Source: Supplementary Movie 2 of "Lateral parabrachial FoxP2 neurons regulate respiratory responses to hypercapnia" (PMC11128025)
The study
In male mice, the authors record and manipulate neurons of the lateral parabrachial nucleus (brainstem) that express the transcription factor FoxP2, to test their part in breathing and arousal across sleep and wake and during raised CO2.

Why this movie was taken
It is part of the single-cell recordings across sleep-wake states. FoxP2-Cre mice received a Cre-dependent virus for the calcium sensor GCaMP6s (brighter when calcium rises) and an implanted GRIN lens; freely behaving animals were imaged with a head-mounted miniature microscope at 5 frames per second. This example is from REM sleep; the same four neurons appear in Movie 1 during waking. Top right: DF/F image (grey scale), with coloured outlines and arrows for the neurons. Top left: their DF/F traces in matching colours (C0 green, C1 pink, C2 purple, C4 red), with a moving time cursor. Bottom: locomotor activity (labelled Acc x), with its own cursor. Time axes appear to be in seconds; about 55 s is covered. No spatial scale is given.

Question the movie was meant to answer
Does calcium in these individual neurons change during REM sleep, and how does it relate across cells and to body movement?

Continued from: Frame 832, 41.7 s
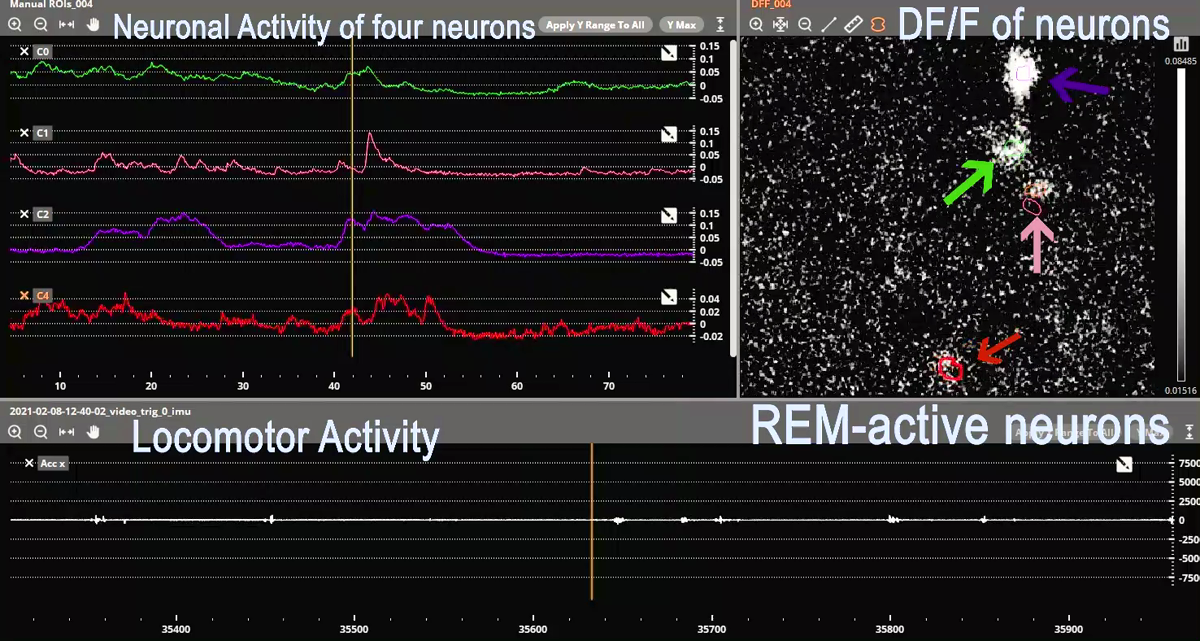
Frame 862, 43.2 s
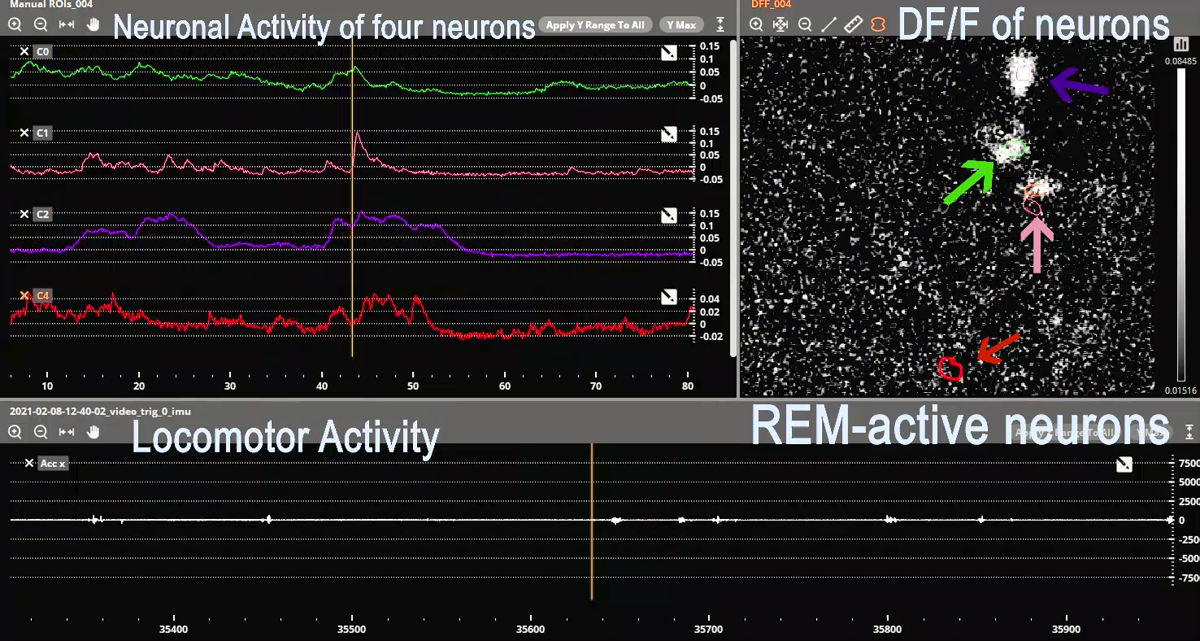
C0 strengthens while C2 eases and C4 drops out, so the active neurons again diverge. C2 stays saturated, but its soma narrows and its trace slips from about 0.12 to 0.09, probably because firing slackens enough for clearance to outpace calcium entry. C0 fills in from a loose patch to a denser cell body by about 42.7 s, and its trace reaches roughly 0.055. The strand joining it to C2 is nearly gone by 43.2 s, so more of C0's signal now looks like its own calcium, and C0 rising as C2 falls points the same way.

C4's weak glow peaks near 42 s and fades by about 42.7 s as its trace falls toward zero, so its small rise was brief. The separate source beside C1 brightens, yet C1's own outline remains dark; the cursor is only just at the foot of C1's next steep rise.

Common drive, if present, is being weighted differently by each cell. The accelerometer is still flat.

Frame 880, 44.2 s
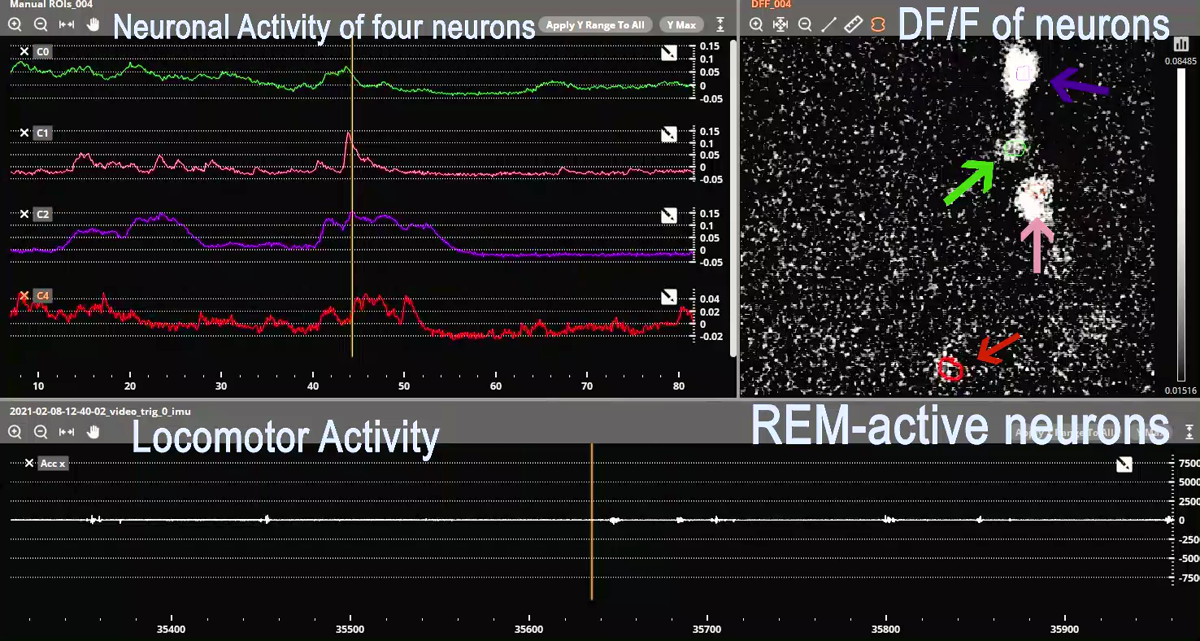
C1 fires its strongest bout since the opening seconds while C2 re-engages and C0 crests and then falls away, so activity swings back to C1 with C2. C1's outline goes from dark to bright by 43.4 s and saturates by 43.5 s, with its trace peaking near 0.13 at 44.0 s, a jump that fits a compact, high-frequency burst. By 44.2 s the trace is already falling, probably because the burst has ended and calcium is being cleared. The adjacent source brightened first and now dims first, while C1's soma stays saturated, so this bout is C1's own, though some light mixes.

C2's soma broadens again and its trace climbs from 0.09 toward 0.15, consistent with renewed firing. C0 edges up to about 0.065 at 43.7 s, during the same upswing, and only then turns down as the strand from C2 reappears; its fall while C2 brightens is further evidence that spill from C2 does not dominate its signal.

A phasic excitatory input that drives C1 and C2 strongly and adds little to C0 is plausible. C4 shows no clear somatic bout, and the accelerometer remains flat.

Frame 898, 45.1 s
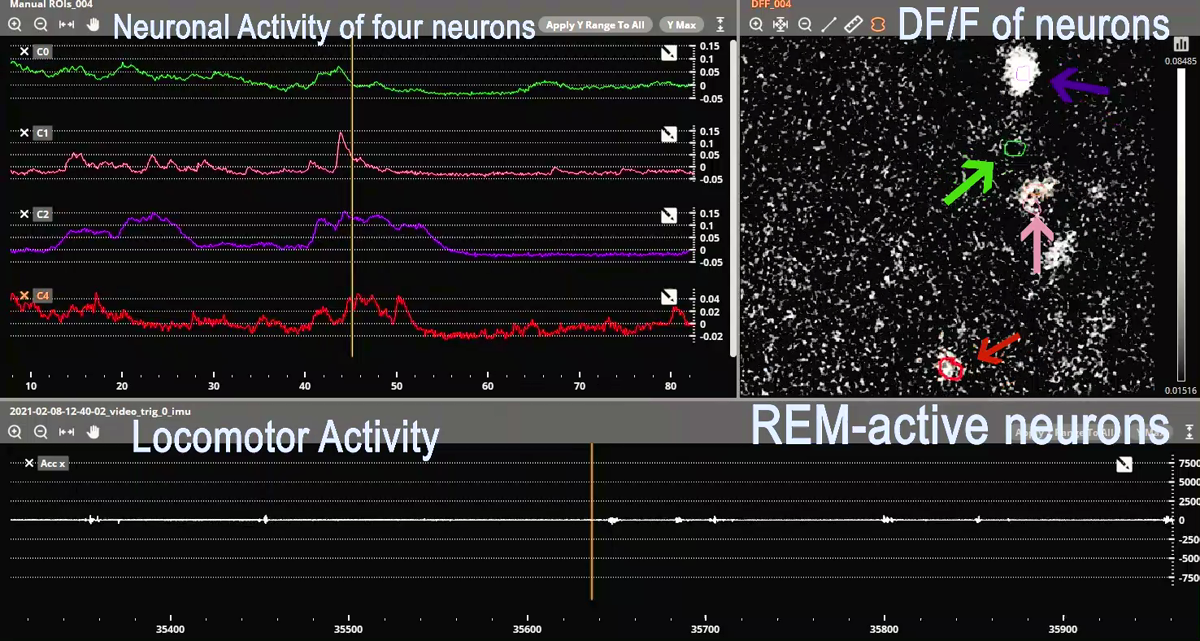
C4 joins in as C0 shuts off and C1's burst clears, so activity passes to a different set of cells while C2 keeps firing. C4's soma emerges from the noise at about 44.5 s and stays visible as its trace climbs to nearly 0.04. The rise is small on the DF/F scale, but is its clearest somatic signal since its peak near 17 s. An unselected source beyond C1 also brightens progressively, at the same place as a fainter glow near 22 s, probably another FoxP2 cell, though it has no trace.

C1's soma thins to a ragged patch and its trace falls to less than half its peak. About a second of decay fits a burst that stopped abruptly, leaving calcium clearance and GCaMP6s unbinding. C0 is dark by 45.1 s. The strand toward C2 fades with it although C2 stays saturated, so that strand need not belong to C2; it could be C0's process or shared neuropil.

Late recruitment of C4 could reflect a higher threshold or a separate input. The accelerometer is still flat.

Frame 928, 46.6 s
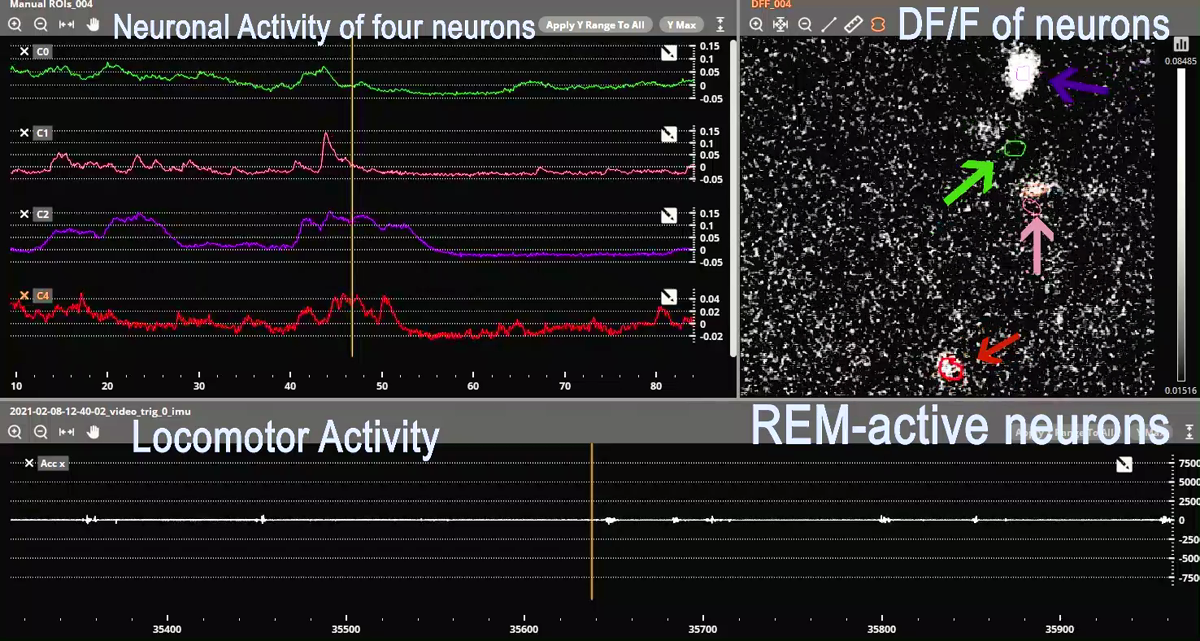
C2 and C4 keep their calcium up while C1 finishes clearing, so activity is now carried by two widely separated cells rather than by a local cluster. C2's soma stays saturated and its trace eases only from about 0.13 to 0.115, which fits continued firing, because GCaMP6s would have decayed much further over this time had spiking stopped. C4's soma remains visible and its trace holds between 0.03 and 0.045, as high as its earlier brief peaks but longer held at that level, though still small on the DF/F scale.

C1's fall pauses near 0.03 between about 45.4 and 46.2 s, with its soma briefly brighter near 45.8 s, so a few more spikes probably interrupted its clearance. Its outline then empties by about 46.5 s, while the adjacent source stays bright. The unselected source beyond C1 fades over about a second, so its recruitment was brief. C0 stays dark. The diffuse patch beside it returns faintly by 46.6 s, again outside C0's outline.

C2 and C4 probably receive a more prolonged drive than C1 does, though differences in intrinsic excitability could also explain this. The accelerometer remains flat.

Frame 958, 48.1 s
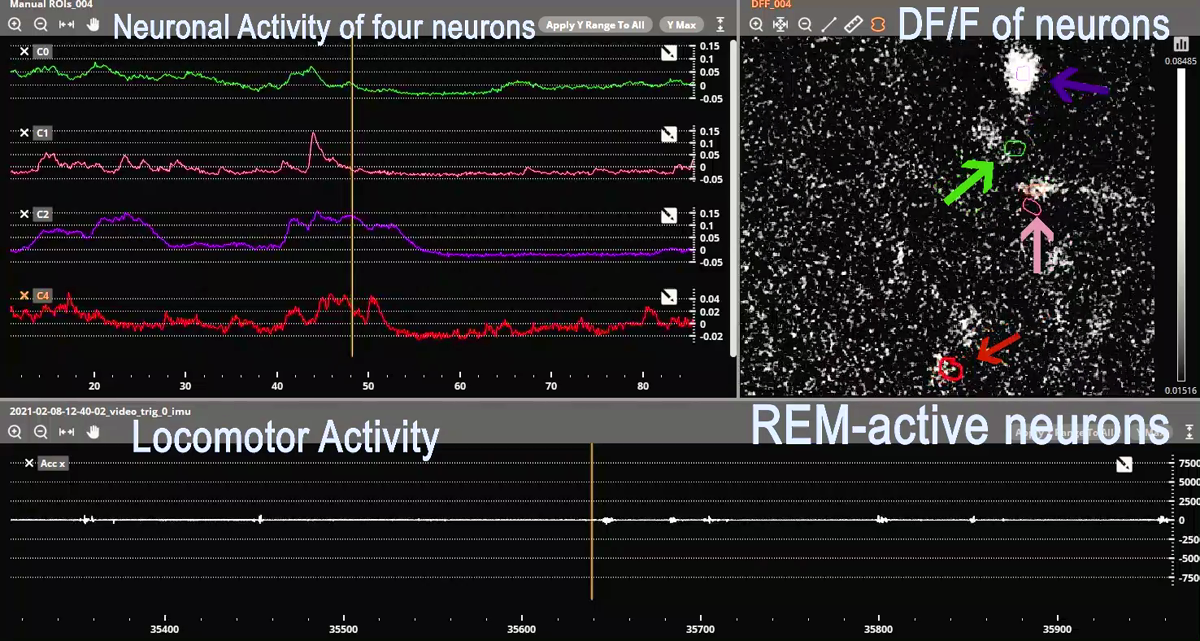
C2 re-engages while C4's bout starts to ebb and an unselected source close to C4 lights up, so activity also shifts within C4's neighbourhood. C2's soma stays saturated and its trace climbs from about 0.115 to 0.137, consistent with renewed firing that more than replaces the calcium being cleared. C4's soma is distinct until about 47.3 s, then fades toward the noise as its trace slips from about 0.04 to 0.025, probably because its firing slackens.

The nearby source emerges at about 47.2 s, is clear by 47.4 s and is still visible, though thinner, at 48.1 s. It lies where a fainter glow appeared near 31 s, and because it brightens as C4 dims, it is unlikely to be spill from C4's soma. It is probably another FoxP2 neuron, but could be neuropil or a process, and it has no trace.

C1 stays dark inside its outline. C0 makes only a faint blip near 47.7 s, about 0.015 high, part of which may be light from the diffuse patch beside it; that patch and the source adjoining C1 persist. This staggering suggests that input reaches individual cells at different times. The accelerometer remains flat.

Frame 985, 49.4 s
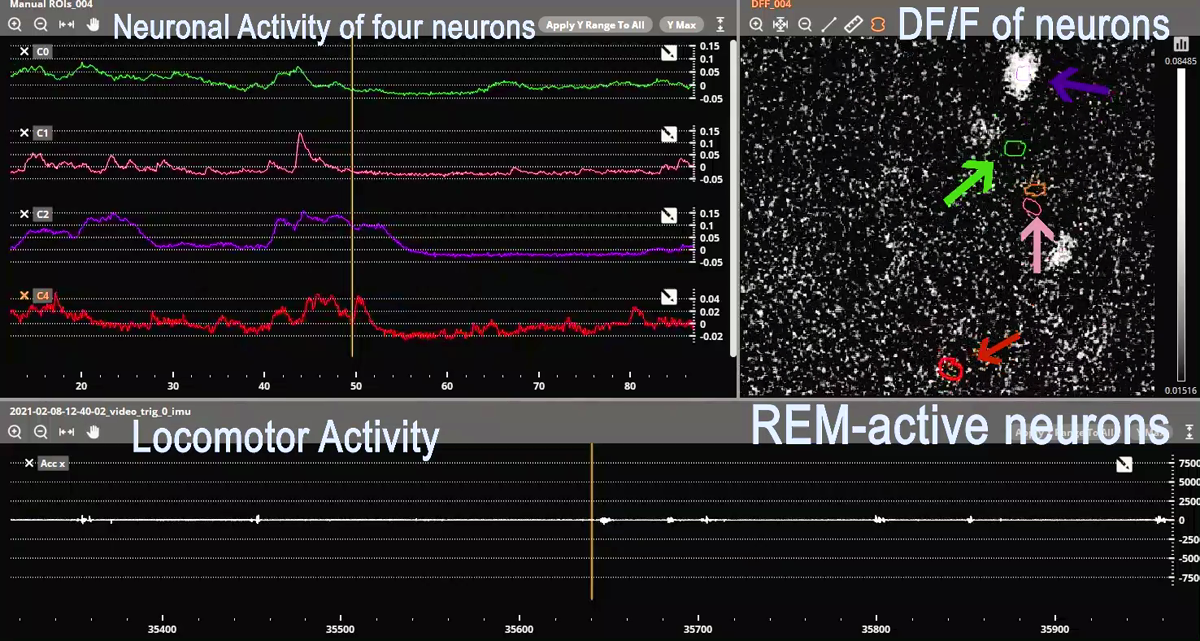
C4 falls silent and C2 begins to ease, while the unselected source beyond C1 starts a second bout, so activity again changes hands rather than stopping everywhere. C4's soma sinks into the noise by about 49.2 s as its trace drops to roughly 0.01, a decline that fits firing having slackened and calcium being cleared. The neighbouring source near C4 has also largely gone by 48.5 s, so its bout lasted little more than a second.

C2 stays saturated, but its soma narrows and its trace slips toward 0.11, so clearance probably now outpaces calcium entry. The source beyond C1 is clear by about 48.5 s and holds. It also brightened near 45 s, so it is probably a repeatedly recruited FoxP2 neuron, and its distance from C2 makes spill unlikely.

The source adjoining C1 fades out, and C0 and C1 remain dark. Input is probably reaching different cells at different times. The accelerometer remains flat.

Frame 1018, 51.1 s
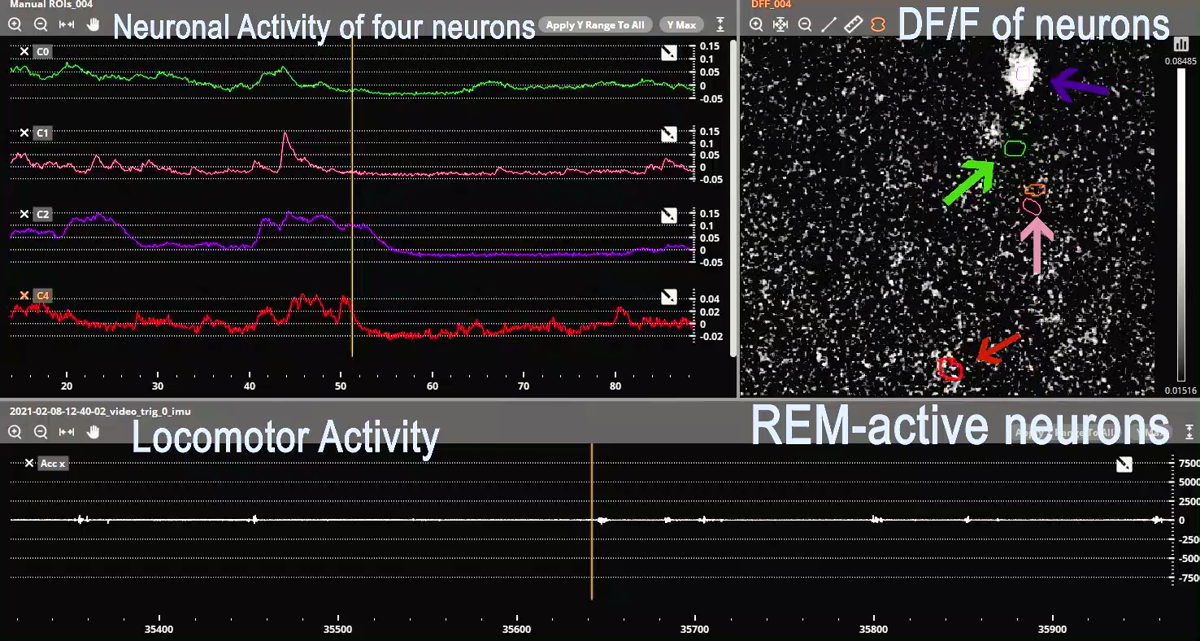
C4 fires again after only a brief pause and C2 recovers from a dip at nearly the same time, so the pair active since about 45 s is briefly restored. C4's soma re-emerges at about 49.7 s and is distinct from 50.0 to 50.5 s, with its trace back near 0.04. It then thins and is barely above the noise by 51.1 s. This fits a short burst followed by calcium clearance; because C4's signal is small, even a partial fall can hide its soma, so its firing need not have stopped abruptly. The earlier "silence" was a gap between bouts.

C2 stays saturated, but its trace sinks to about 0.085 at 50.2 s and then turns up to about 0.10, so renewed firing probably overtakes clearance just after C4's onset. The unselected source beyond C1 fades as C4 brightens, which argues against a uniform brightness change. C0 and C1 remain dark, though the diffuse patch beside C0 persists.

A brief input reaching both C4 and C2, on top of C2's more persistent drive, is plausible. The accelerometer remains flat at the cursor.

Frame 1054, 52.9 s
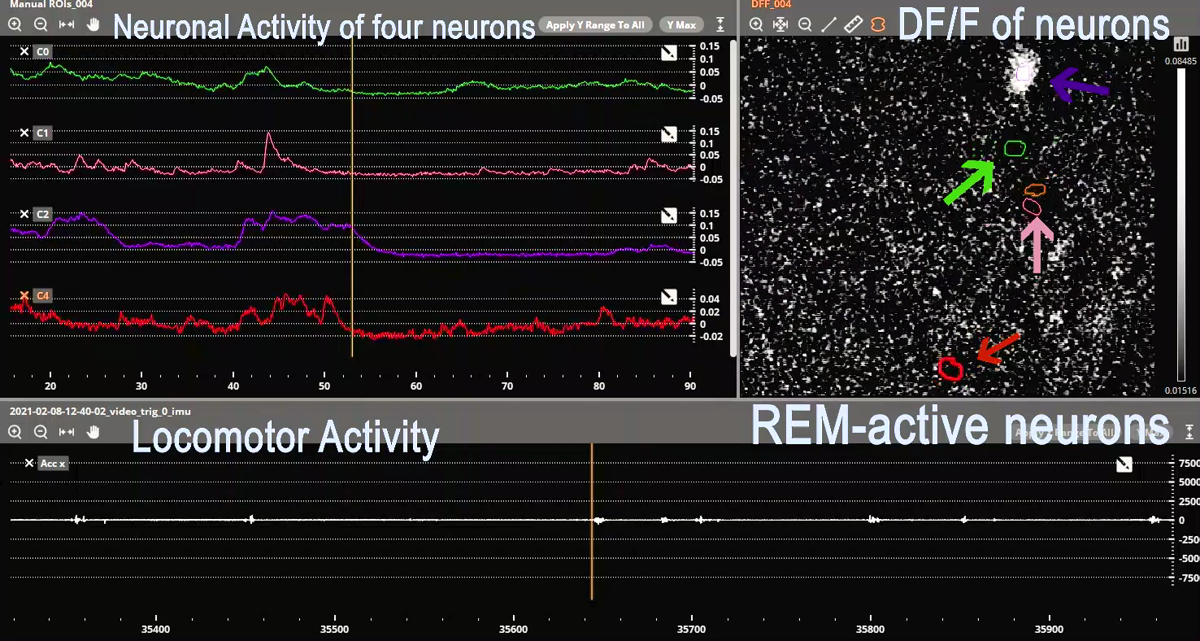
C2 is now the only one of the four traced neurons still clearly active, as C4's bout ends and the surrounding activity dies down. C4's soma is lost in the noise by about 51.8 s and its trace falls about 0.01 below its reference level, which fits firing having stopped or slowed and calcium being cleared. The diffuse patch beside C0 also fades by about 52.0 s. C0 and C1 stay dark.

C2 holds between 0.09 and 0.10 with a saturated soma, so it probably keeps firing, but its soma thins slightly by 52.9 s as the trace reaches the edge of its decline. The unselected source close to C4 glows weakly again, brightest near 52 s, at the same place where it lit up near 31 and 47.5 s. It rises as C4 falls silent, so it is probably a separate, repeatedly recruited cell.

Loss of a shared drive is plausible, with C2 receiving more persistent input or being more excitable. The accelerometer is flat at the cursor, though its trace spans about ten minutes, so a brief twitch would be hard to time against these bouts.

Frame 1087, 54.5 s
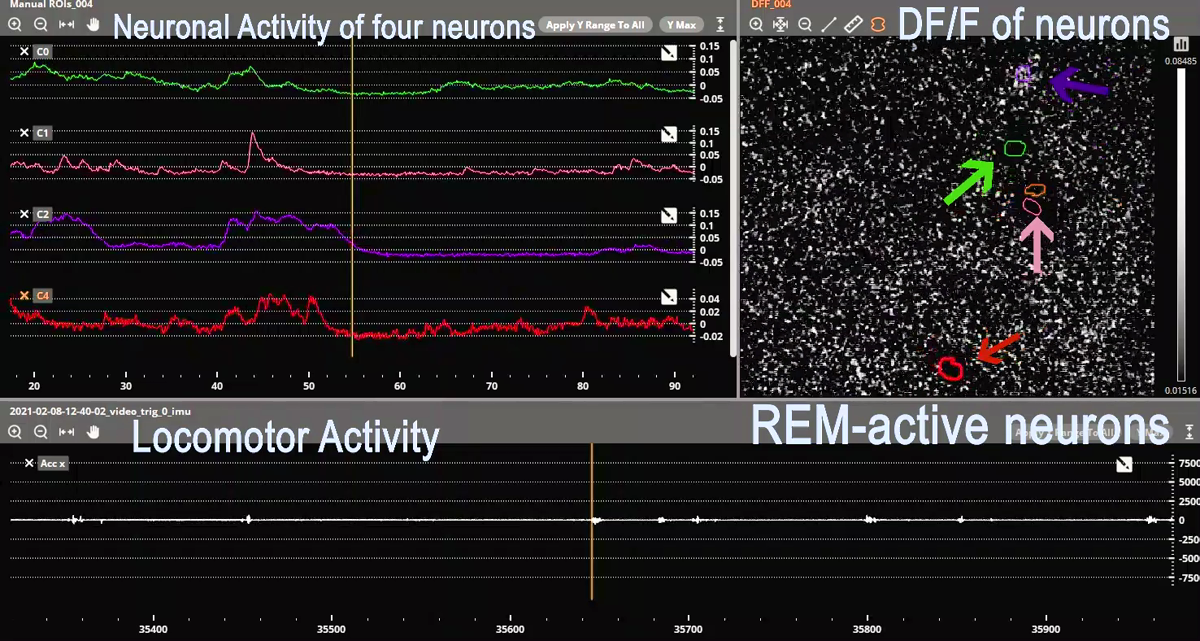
C2, the last of the four traced neurons still active, now shuts down, ending the run of bouts that began near 40 s. Its soma loses saturation, shrinks steadily from about 53.1 s and is only a faint patch by 54.5 s, while its trace falls from about 0.09 to roughly 0.03. The drop is about as steep as the last part of C2's earlier shutdown near 26–27 s, but here it follows the plateau directly, without a slow taper. Firing therefore probably fell off sharply, leaving calcium to be pumped out and to unbind from the sensor.

C0, C1 and C4 stay dark, with all three below their reference levels. They dropped out in turn over the preceding eight seconds or so, so separate inputs or thresholds fit better than one abrupt loss of shared drive.

The accelerometer is still flat up to the cursor, but a small deflection starts within about a second ahead on its compressed axis. The start of the shutdown therefore appears to precede a slight movement by one to two seconds. This could mark a twitch or the end of REM, but without EEG or EMG neither can be confirmed.

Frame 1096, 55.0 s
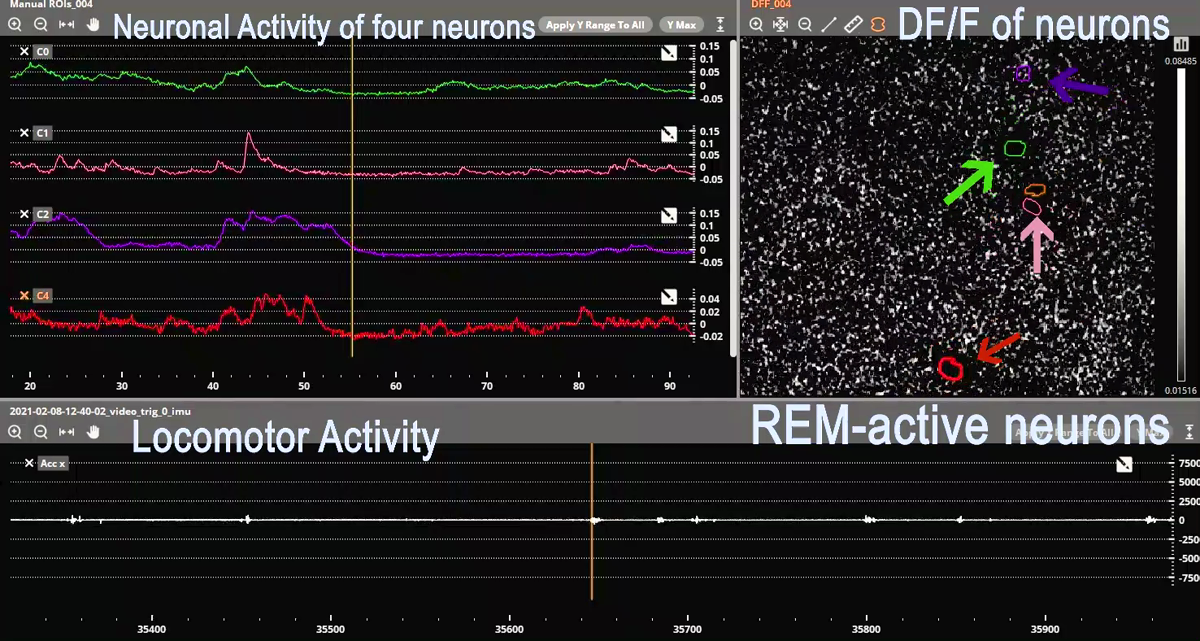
C2 has nearly finished clearing its calcium, so all four traced FoxP2 neurons are now near or below their reference levels. C2's faint somatic patch is last distinguishable at about 54.6 s and then merges with the noise as its trace drops to about 0.02, still heading down. This smooth fall, with no new upturn, fits residual calcium being removed and GCaMP6s unbinding after firing stopped or dropped sharply.

The cells reach this quiet one after another, C0 by about 45 s, C1 by 47 s, C4 by 52 s and C2 last, which again fits separate inputs or thresholds.

The traces drawn beyond the cursor show several seconds of quiet, with only small later rises. The cursor now stands at the foot of a slight movement, whose deflection is far smaller than those drawn for waking in Movie 1, so a twitch or a state change is possible but unproven. Overall, these cells fired strong, partly overlapping bouts during scored REM without detectable movement; their relation to breathing is not shown.

